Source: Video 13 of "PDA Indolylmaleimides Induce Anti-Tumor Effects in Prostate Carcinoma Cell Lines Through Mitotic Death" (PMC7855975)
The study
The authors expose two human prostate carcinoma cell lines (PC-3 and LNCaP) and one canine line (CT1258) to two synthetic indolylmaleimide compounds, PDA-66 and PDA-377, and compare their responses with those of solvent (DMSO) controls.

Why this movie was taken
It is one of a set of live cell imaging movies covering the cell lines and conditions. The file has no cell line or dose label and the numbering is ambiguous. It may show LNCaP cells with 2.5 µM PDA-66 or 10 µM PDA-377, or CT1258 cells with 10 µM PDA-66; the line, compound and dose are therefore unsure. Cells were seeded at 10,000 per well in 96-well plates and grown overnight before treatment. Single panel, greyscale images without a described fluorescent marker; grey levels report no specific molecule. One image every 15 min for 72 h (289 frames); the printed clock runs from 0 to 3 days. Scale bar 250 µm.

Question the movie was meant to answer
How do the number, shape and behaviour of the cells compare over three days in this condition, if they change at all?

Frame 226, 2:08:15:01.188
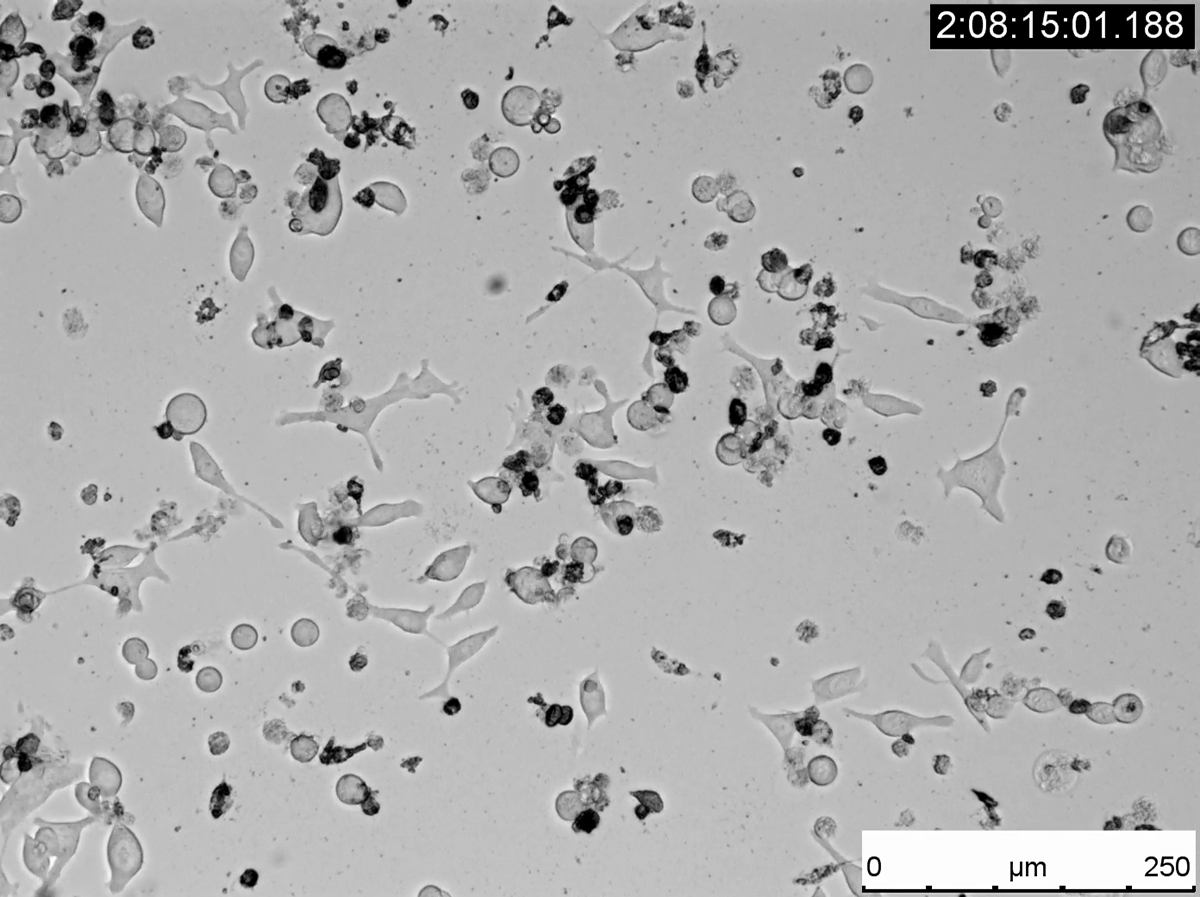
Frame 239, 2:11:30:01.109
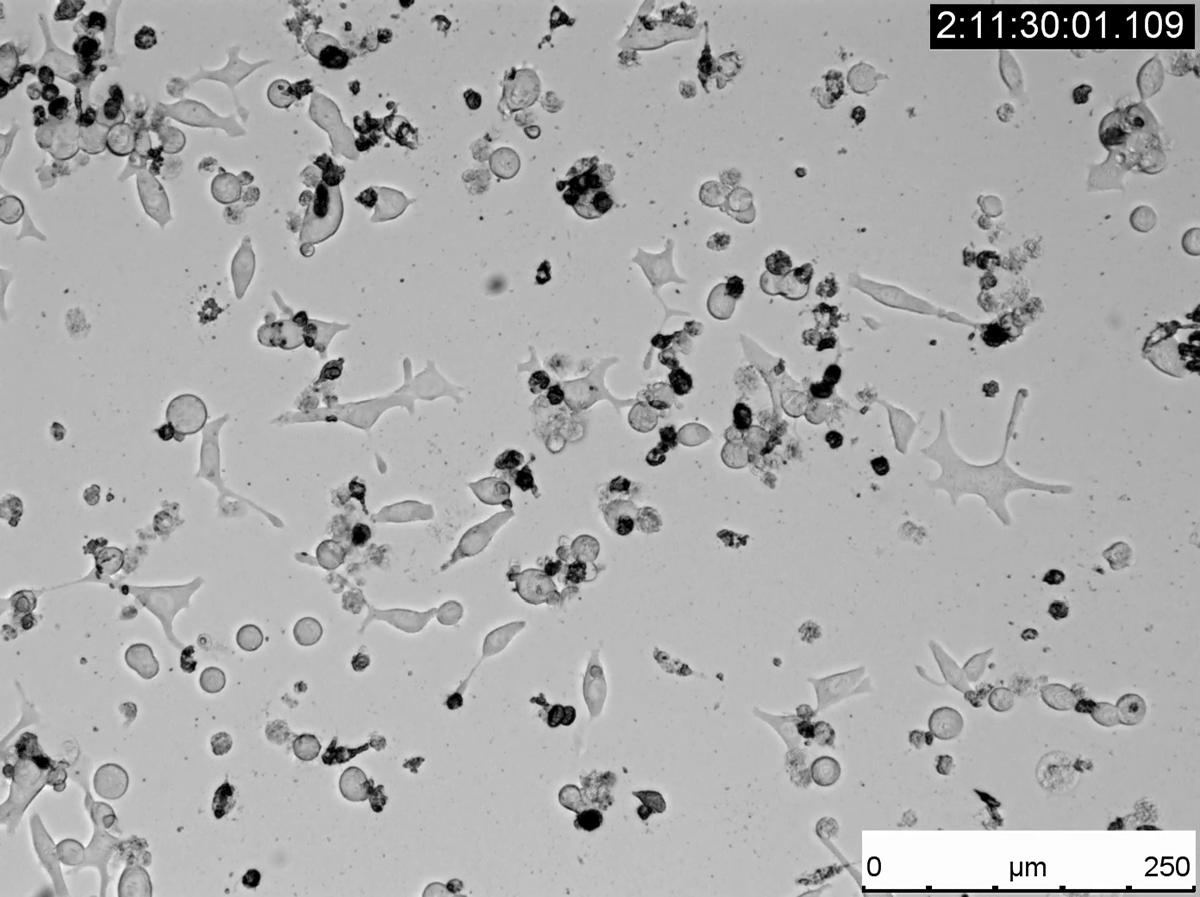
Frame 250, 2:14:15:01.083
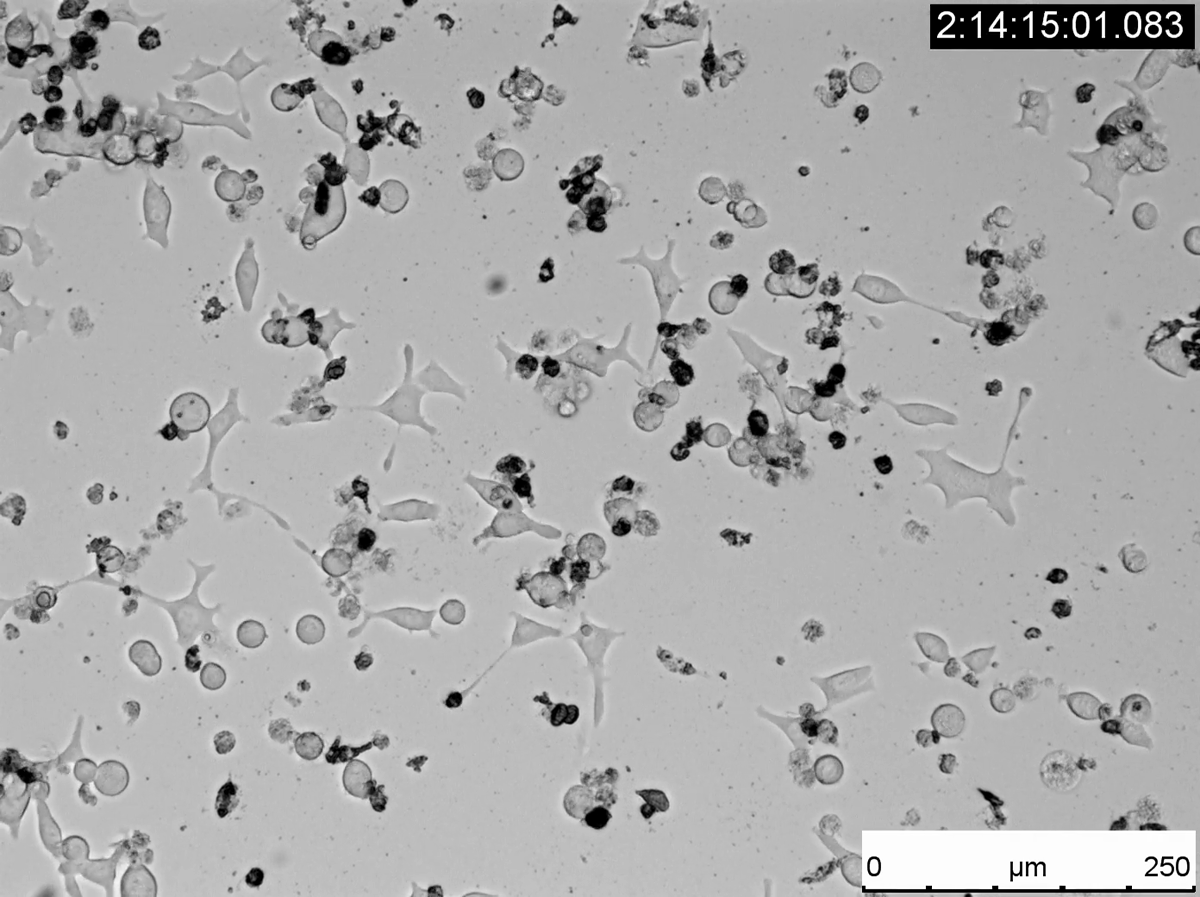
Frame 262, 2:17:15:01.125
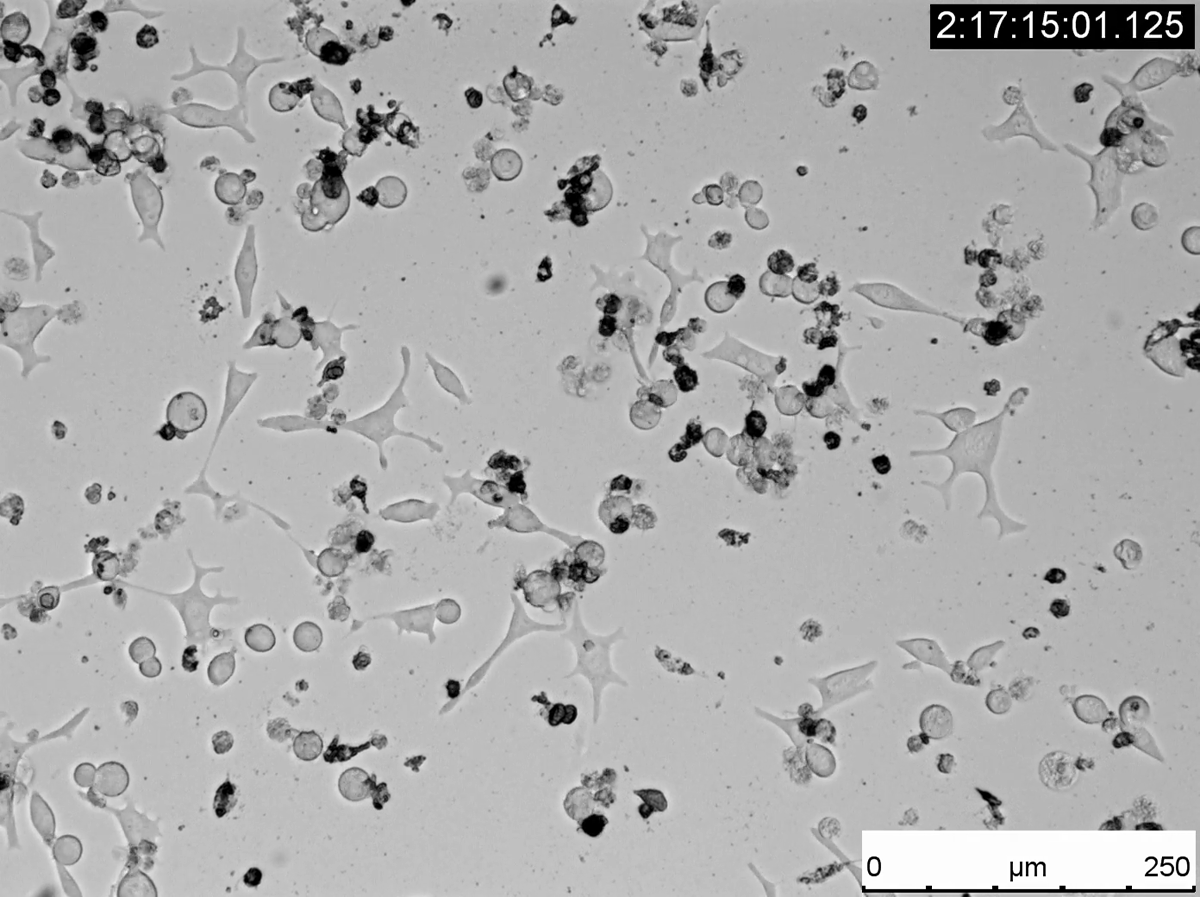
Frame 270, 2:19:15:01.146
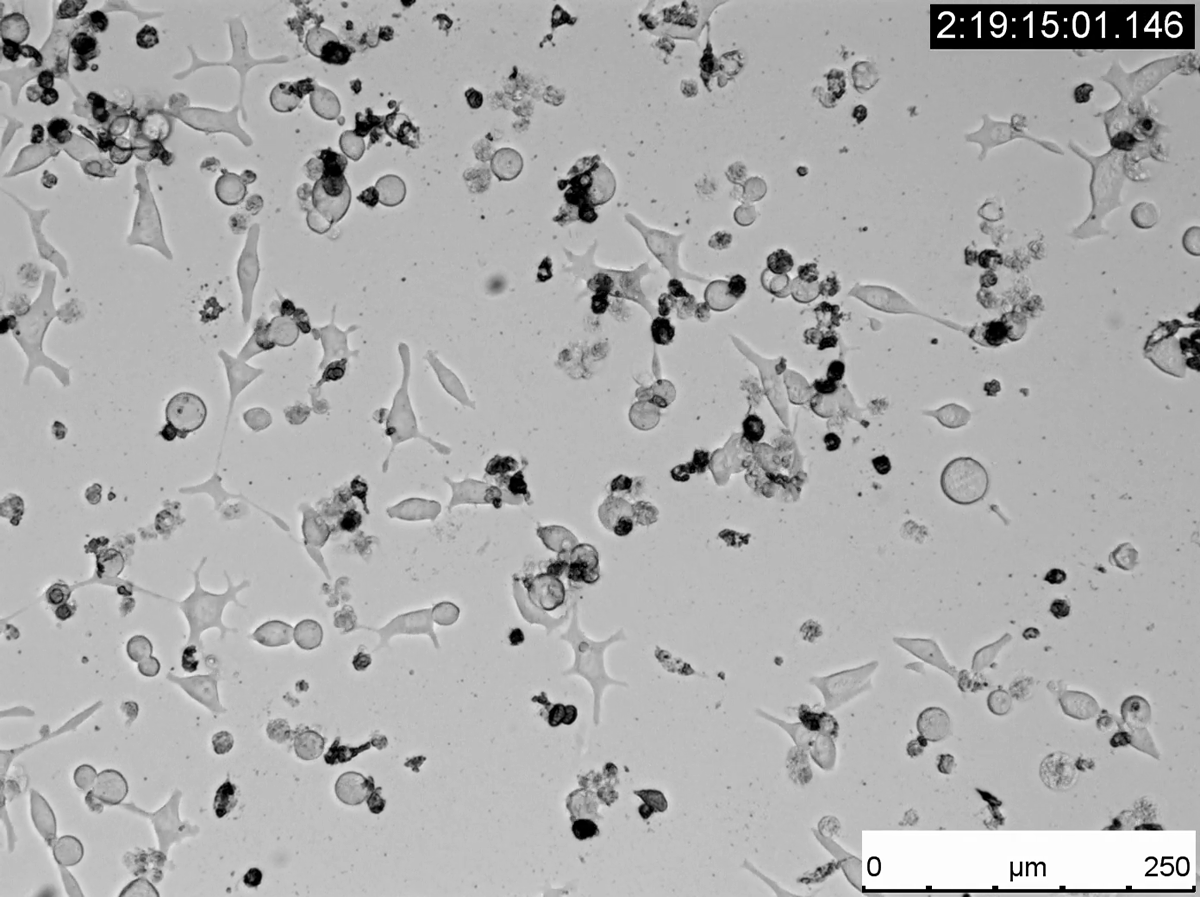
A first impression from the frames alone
A furrow forms, nearly vanishes, re-forms and finally disappears over about 12 h. Seen, as recorded in the notes: a sphere about 21 µm wide pinches into unequal spheres at 55 h, is nearly smooth at 60-60.75 h, is two touching spheres again at 64.25 h, and is one 21 µm sphere by 67.5 h. Known: an ordinary failed furrow regresses once, within a few hours. Inference: a round cortex that constricts repeatedly fits periodic or unstable actomyosin contraction, which in other cells appears when microtubules are lost and RhoA activity rises through GEF-H1 release. The return to the starting width argues against separate daughters.

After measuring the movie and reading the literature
One dividing cell pinches twice, then re-merges
In a drug-study movie, one round cancer cell pinches into two unequal lobes, smooths almost back to one, splits again into lobes of the same sizes, and about 12 hours after starting becomes one sphere of the original volume.

The deciding tests, membrane, DNA and myosin markers, are not available for this movie, and its compound and dose are uncertain. What is seen is a shape change in one cell; its cause is inferred.

The shape change is real. A round cell shows blebs and dark masses at about 52.5-54.5 h, then within one 15-min interval becomes two unequal lobes at 55.0 h. The neck briefly widens and tightens again, stays at 12-14 µm for about three hours, widens to about 22 µm by 60.5 h, narrows from 61.5 to 64 h, and holds at 14-16 µm to 67.25 h. One frame later the cell is a single ovoid, and it stays round. Volume is constant within about 5%, against a visiting neighbour or stacked cells. Drift and repeated frames do not explain it.

A periodically contracting cortex fits less well. The two long constrictions have opposite kinetics: the first abrupt to form and slow to relax, the second slow to form and abrupt to vanish. Lobe diameters are the same both times and the axis differs by about 6°, so I infer that the same two lobes persisted. The early wobble speaks for some furrow instability.

Another doublet in the same movie smooths to a similarly convex outline while a line between its parts stays visible, notches again, and ends as two bodies. Loss of a notch is therefore not proof that a furrow is undone. This control is imperfect: it arose from a single spread outline, so its origin is unclear. In the target a line crosses the neck only during the second constriction, varies from frame to frame, and the score is noisy in undivided cells. Whether furrow 1 reopened is unresolved. The blebs and dark masses suggest mitosis but also occur in a cell not seen to divide.

The best reading is a stalled division that finally failed (about 60%). The source paper shows the outcome: in Figure 2G-J unequal daughters 'merge again'. Papers opened in part describe stalled daughters of non-adherent cells and return to one round cell in spheroids. Only the smoothing and re-notching was not found in the passages read or in the searches.

This is 1 cell in 1 of 2 scanned movies; no drug effect or RhoA pathway can be claimed. Membrane and DNA labels imaged every minute would separate reopening from compaction.

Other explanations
1. Fully closed daughters that compact, decompact, then fuse (about 20%). For: doublets at x 600 and x 870 smooth and re-notch; a line is present in furrow 2. Against: no line in the target's smooth phase or furrow 1; true fusion is rarer than failure of an unfinished division (established knowledge).
2. One undivided cortex that furrows repeatedly, the first reader's reading (about 15-18%). For: no detectable interface up to frame 252; the brief widening and re-tightening at frames 221-224 is a further fluctuation. Against: opposite kinetics of the two long episodes (fast in, slow out; slow in, fast out); same lobes and near-same axis; no measurable period; cortical oscillation after microtubule loss usually takes minutes (established knowledge). RhoA, GEF-H1 and myosin are untested.
3. Two unrelated cells overlapping (under 2%). Against: continuous track from one sphere and near-constant volume.
4. Drift, focus or splice artefact (under 1%) for the shape change; focus remains a real weakness of the interface score.

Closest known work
PMC7855975 (source; opened, Figure 2 viewed): nearest. Same: unequal daughters merge into one cell. Differs: spread PC-3 daughters, one merge, no second furrow.
PMC5823655 (passages read): non-adherent fibroblasts stall before abscission, midbody proteins lost after more than 3 h; regression only if cytokinesis has not reached late stages. Same: round, stalled lobes for hours. Differs: adhesion is the variable; no regress-reform-merge sequence in the passages read.
PMC5438690 (passages read): in a spheroid, two daughters of an anaphase cell return to 'a unique round cell'. Differs: about an hour, single regression.
PMC3741384 (abstract opening) and PMC7349700 (abstract): not opened; stalled lobes in suspension cells, and furrows in multinucleate Dictyostelium.
Searches for repeated furrowing and cortical oscillation gave no match by title or abstract. What is left as new: only the smoothing and re-notching between division and merge, in 1 cell.

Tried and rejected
- Period: two long episodes plus one brief wobble, none measurable.
- Alternation scan: 139 tracks in main, 137 in Video 12. In main, 2 tracks had the sphere-8-sphere-8-sphere pattern: the target, and track 98, a textured irregular cell. Most other main hits were elongating cells. Video 12 scan hits were not checked one by one.
- Doublet filter: 16 episodes in main (2 are the target; several are spread or clustered cells), 5 in Video 12. Only the target was seen to go from one sphere to two lobes and back to one. In Video 12, 2 sphere-to-doublet divisions appear to separate without merging, viewed about every third frame.
- Volume test against overlap: passed, though lobed phases read 3-5% below sphere phases.
- Ridge test for the x 870 doublet: segmentation unstable (solidity 0.64-0.97), so it is used only by eye.
- Dark inclusions as chromosomes: cannot be proved without a DNA marker.

